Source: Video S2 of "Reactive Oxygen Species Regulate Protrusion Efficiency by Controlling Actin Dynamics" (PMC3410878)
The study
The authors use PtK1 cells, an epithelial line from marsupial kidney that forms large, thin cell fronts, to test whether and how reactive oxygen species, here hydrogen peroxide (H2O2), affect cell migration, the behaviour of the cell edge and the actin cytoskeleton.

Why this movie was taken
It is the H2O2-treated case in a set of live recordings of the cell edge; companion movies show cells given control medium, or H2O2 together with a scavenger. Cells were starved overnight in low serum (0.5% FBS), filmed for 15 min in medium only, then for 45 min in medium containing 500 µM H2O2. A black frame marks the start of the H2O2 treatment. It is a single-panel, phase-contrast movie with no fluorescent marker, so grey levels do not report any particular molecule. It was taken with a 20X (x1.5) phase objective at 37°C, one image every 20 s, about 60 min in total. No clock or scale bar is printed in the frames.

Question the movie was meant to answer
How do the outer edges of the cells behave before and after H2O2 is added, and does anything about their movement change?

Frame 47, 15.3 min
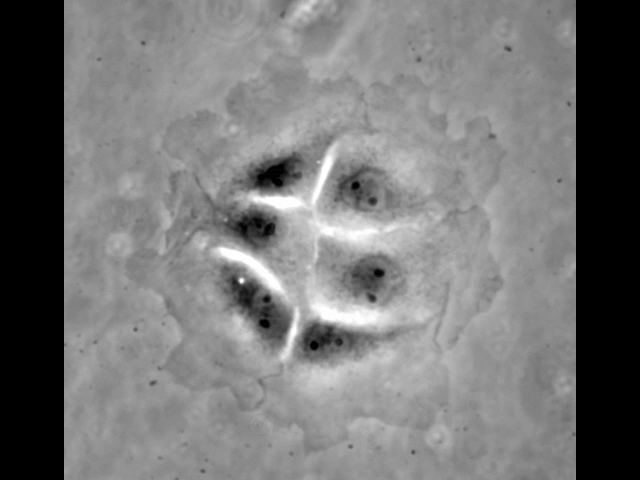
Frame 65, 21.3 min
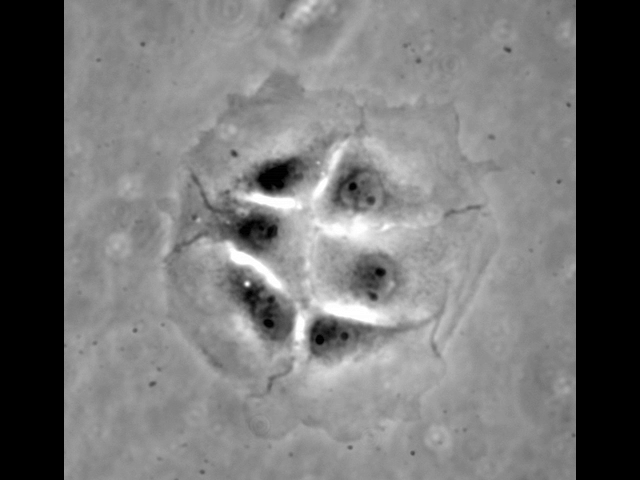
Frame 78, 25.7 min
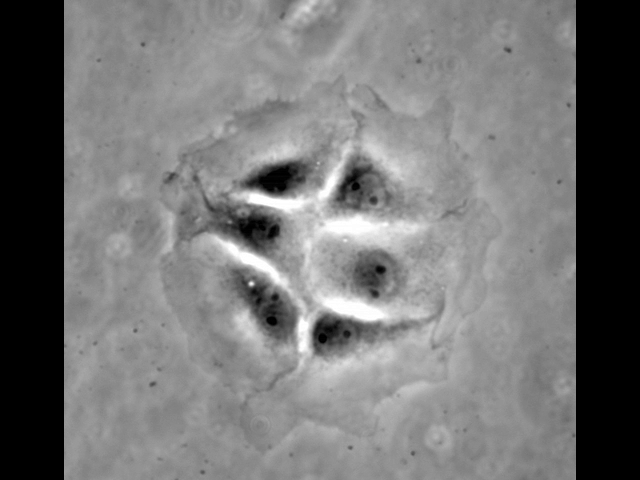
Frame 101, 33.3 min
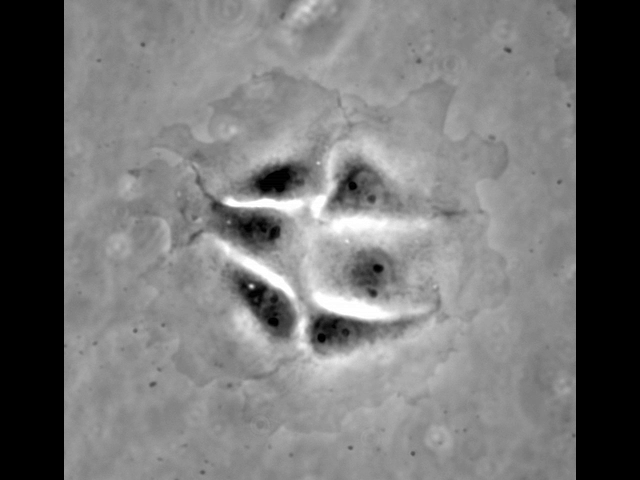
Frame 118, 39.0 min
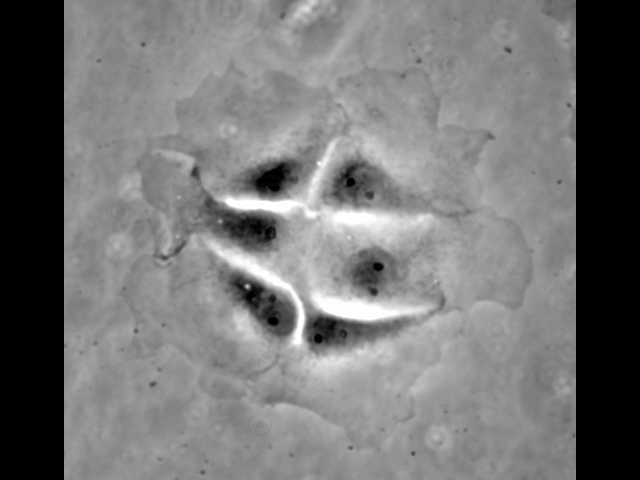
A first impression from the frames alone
Spreading beyond the baseline comes only after a withdrawal and a lag of roughly ten minutes or more. Frames: after the exchange the lobed margin is drawn in to straight or concave edges (about 17-24 min). Protrusion restarts in patches at about 23 min, is broad from about 28 min, and the island exceeds its earlier extent by 44-49 min. Established knowledge: H2O2 enters cells and oxidises phosphatases and actin regulators within minutes, so a direct effect on assembly need not take this long. Inference: the lag may reflect recovery from the exchange, adaptation as cells consume H2O2, or a slower step such as adhesion turnover or kinase signalling. Per the earlier notes, the control island also withdrew but did not regain its extent, so the rebound fits H2O2 better than the withdrawal does.

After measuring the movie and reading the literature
Cells shrink back before spreading in peroxide
In the one peroxide-treated island filmed, total area fell by about a tenth for 12 minutes and later reached about a fifth above its starting size, but only three of six stretches of edge showed both steps, and an untreated island had a smaller setback on a similar schedule, so the delay cannot be pinned on peroxide.

The claim holds for the island's total area and fails for the rim taken piece by piece. It rests on one treated island, and its cause could not be tested with these files.

After correcting a 5 px stage jump at the black frame, the island's area falls from 99% just after the exchange to 89% at 27 min, returns at 34 min and peaks at 120% at 52 min. A second mask agrees on the minimum, the regain and the later 20%. The rim that needed no hand guides reaches its minimum at the same time but regains only at 41 min and exceeds baseline by 3%, so the overshoot lies in a few large lobes. Of six arcs of rim, four withdrew, five later passed their earlier maximum, and three did both in order. The right arc advanced with almost no withdrawal; the bottom arc withdrew and never came back. 'Whole rim' and 'only after' are therefore too strong.

The baseline was not a resting state. The island grew by 12% before treatment, and that line extended would exceed the area reached. The Methods say low-serum medium was added for those 15 min, so the growth may itself follow feeding; that is inference.

The other movies divide the problem, with one island each. The control was also growing; it withdrew to 94%, turned at 32 min and did not regain. The scavenger island had not been growing and stayed within 2%. The island with H2O2 and a MEK inhibitor fell to 89%, turned at 37 min and ended at 94%. A withdrawal and a wait thus occur without H2O2. The island-level overshoot appears in one of four movies, and there regrowth outpaced the island's own earlier best, also in the unguided rim. That agrees with the reader that the rebound fits H2O2 better than the withdrawal does, without proving it.

The argument that a direct effect need not take this long is weakened by the paper's fixed-cell data: cofilin dephosphorylation and free barbed ends are modest at 15 min and strong by 30-60 min, while myosin light chain phosphorylation is already raised in the lamella at 15 min. Early contractility followed by later actin growth would give such a curve; this is unseen here.

Figure 1G already plots this island, and two kymographs show the fall and the later advance. The passages read discuss persistence and width. What is left is an undiscussed time course in published data, mostly ordinary. A mock exchange, then H2O2 added slowly over many islands, would settle it.

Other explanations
A. Exchange disturbance alone, then the earlier spreading resumes, H2O2 adding little. For: 12% growth before treatment; Methods say medium with 0.5% FBS was added for those 15 min, so that growth may itself follow feeding (inference); control withdrawal; extrapolated trend above the observed area. Against: the control was also growing (0.44% per min) and never regained its area; regrowth outpaced the earlier best slope in the H2O2 island only among the two growing islands compared. About 28%.

B. H2O2 itself causes the withdrawal through early contractility, then ERK-dependent protrusion overtakes it. For: 11% loss in 2 of 2 H2O2 islands without scavenger; pMLC rise in the lamella by 15 min; no overshoot in the one MEK-inhibitor island. Against: the control withdrew too; the MEK-inhibitor minimum is 10 min later; in 2 of 6 arcs advance came with almost no withdrawal. About 15%.

C. Adaptation as cells consume H2O2. No sensor in the movie; the paper's probe was read once, at 20 min. Not testable. About 5%.

D. Tracking, focus or stage artefact. The jump was removed; a second mask and the authors' own kymographs show the same fall and advance. About 2%. The overshoot's exact size is less secure than its existence.

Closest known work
PMC3410878 (source; opened): same island, same fall and later advance at two or three sites in Fig. 1G. Left over: an island-level time course, the arc counts, the pre-existing growth and the control withdrawal.
PMC4713067 (opened): growth-cone lamellipodia retract for 5-8 min after partial Arp2/3 block, then recover as Rac1 activity rises. Same shape of response; different cell and drug, recovery to usual motility only.
PMC3914813 and PMC10724141 (abstracts only): spontaneous protrusion-retraction cycles; no H2O2 mentioned in the abstract text shown.
Seven searches found no paper on withdrawal followed by overshoot under H2O2 in epithelial islands; the search covers titles and abstracts only.

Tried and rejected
- First automatic outlines jumped to wrong contours; discarded.
- Unguided second outlines: minimum about 26 min but late lobes missed (102k px at the end, 114k with guides).
- Outlines for the UO126 island failed; a texture mask was used. It sits in the halo. It reproduces the control dip (33.0 min) and the flat scavenger trace.
- My earlier statement that the sector near 100 degrees advanced without withdrawing had not been measured; now measured (3 px fall), and it is a guided sector.
- Overshoot times of 15-16 min (230, 290-300 degrees; upper-right arc) lie at the join after the black frame; not used.
- Withdrawal depth predicting overshoot: rejected (r = -0.31).
- The same angular subset in the scavenger island dips to 0.958 although the whole island does not, so subset areas vary by several percent without any island response.
- No pixel size is given; speeds stay in pixels.

